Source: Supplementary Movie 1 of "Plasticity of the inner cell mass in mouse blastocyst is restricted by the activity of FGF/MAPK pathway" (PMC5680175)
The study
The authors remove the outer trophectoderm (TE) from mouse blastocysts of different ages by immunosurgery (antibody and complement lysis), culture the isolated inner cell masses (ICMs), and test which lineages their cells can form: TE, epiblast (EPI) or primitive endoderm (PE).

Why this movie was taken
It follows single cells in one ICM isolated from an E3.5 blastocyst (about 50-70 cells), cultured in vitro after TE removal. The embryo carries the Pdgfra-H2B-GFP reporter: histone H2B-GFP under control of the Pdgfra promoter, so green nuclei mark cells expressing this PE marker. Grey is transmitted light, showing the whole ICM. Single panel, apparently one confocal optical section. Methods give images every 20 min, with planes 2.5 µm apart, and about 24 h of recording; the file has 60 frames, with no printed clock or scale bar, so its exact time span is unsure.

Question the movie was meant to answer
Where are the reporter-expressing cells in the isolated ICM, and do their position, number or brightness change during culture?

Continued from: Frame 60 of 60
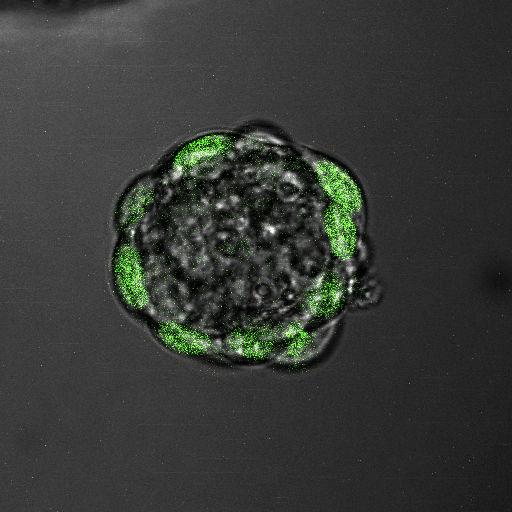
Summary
An isolated ICM exposes its whole periphery, and its reporter-positive cells came to occupy that surface. Times assume 20 min per frame. At the start, about six unequally labelled nuclei lay mostly deep, with some at the margin. By frames 9-19 (about 3-6 h) the mass bulged, recompacted and shed cells, some with compact H2B-GFP, probably dying; over the same period the core lost more than half its label. Labelled nuclei lined much of the margin by frame 27 (9 h) and formed discrete surface cells by frame 40 (13 h). The shell then survived repeated rolling, one step by about 50 degrees, with neighbours mostly keeping their order, although its cells continued to dome and flatten. A bright deep nucleus appeared at frame 53 (17 h) but was not followed to the surface. By frame 60 (20 h) about nine labelled nuclei ringed a reporter-poor core. In other isolated ICMs, PE cells move outward and an apical domain with lower surface tension retains them (PMC11906357); another study found static tension and adhesion differences insufficient and emphasised the livelier surfaces of PE cells (PMC8896887). None of these was measured here.

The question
The movie answers partly. Position is clearest: reporter-positive cells change from mostly deep (frame 1) to an almost complete outer ring (frames 27, 40, 56 and 60), and the pattern persists through changes of plane. The change has two phases. The core loses label first, by about frame 20, as outward sorting or loss of deep cells would predict. The margin's total signal then rises nearly threefold by the last frames while the core stays low and flat, so later filling needs H2B-GFP accumulation, outer *Pdgfra* activation or cells from other depths. Number rises in this section from roughly six to nine, but one section of a rolling ICM cannot give a total. Surface nuclei become about 1.5 times brighter on average, although abrupt single-frame changes mostly reflect focus. The study's supplementary table lists, for its first two tracked E3.5 ICMs, mostly surface cells that switched the reporter on; tracking elsewhere found such switching rare (PMC11906357). Cells could not be tracked continuously here, so the routes remain unseparated. The E4.5 ICM movie starts with the labelled ring already in place, so this E3.5 ICM was caught earlier in the process. TE and EPI fates were not shown.

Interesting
First, some reporter-positive cells left the ICM early, with compact H2B-GFP in detached bodies (frames 9-28). This could be elimination of misplaced or unfit PE-like cells, or damage from surgery and culture. The E4.5 movie also shows compact labelled bodies at the surface, so such loss is not special to unsorted ICMs. Death is likely; its cause is unknown. Full-volume tracking with a live caspase reporter, with and without caspase inhibition, would test it.

Second, one poorly labelled surface stretch can be followed through all the rolling from frame 44 to frame 60 (about 5 h), always between the same labelled neighbours. A weak PE-like, EPI-like or TE-like cell could occupy it, or nuclei there may lie outside the plane. I am fairly confident the stretch is real and unsure of its identity; E3.5 ICMs, unlike slightly older ones, can still make TE (PMC8896887). Staining the filmed ICM for CDX2, SOX17 and NANOG would test this.

Third, surface cells repeatedly domed and flattened after the ring formed (frames 28-60). Uneven polarisation, the lively surfaces typical of PE cells, or rounding for mitosis could each contribute; in frame 31 a cell rounded out with compact chromatin, and by frame 32 the flank was smooth again, without a traceable outcome. Changing sections make me only moderately confident. Membrane and myosin reporters, faster imaging, aPKC staining and brief myosin inhibition would test this.

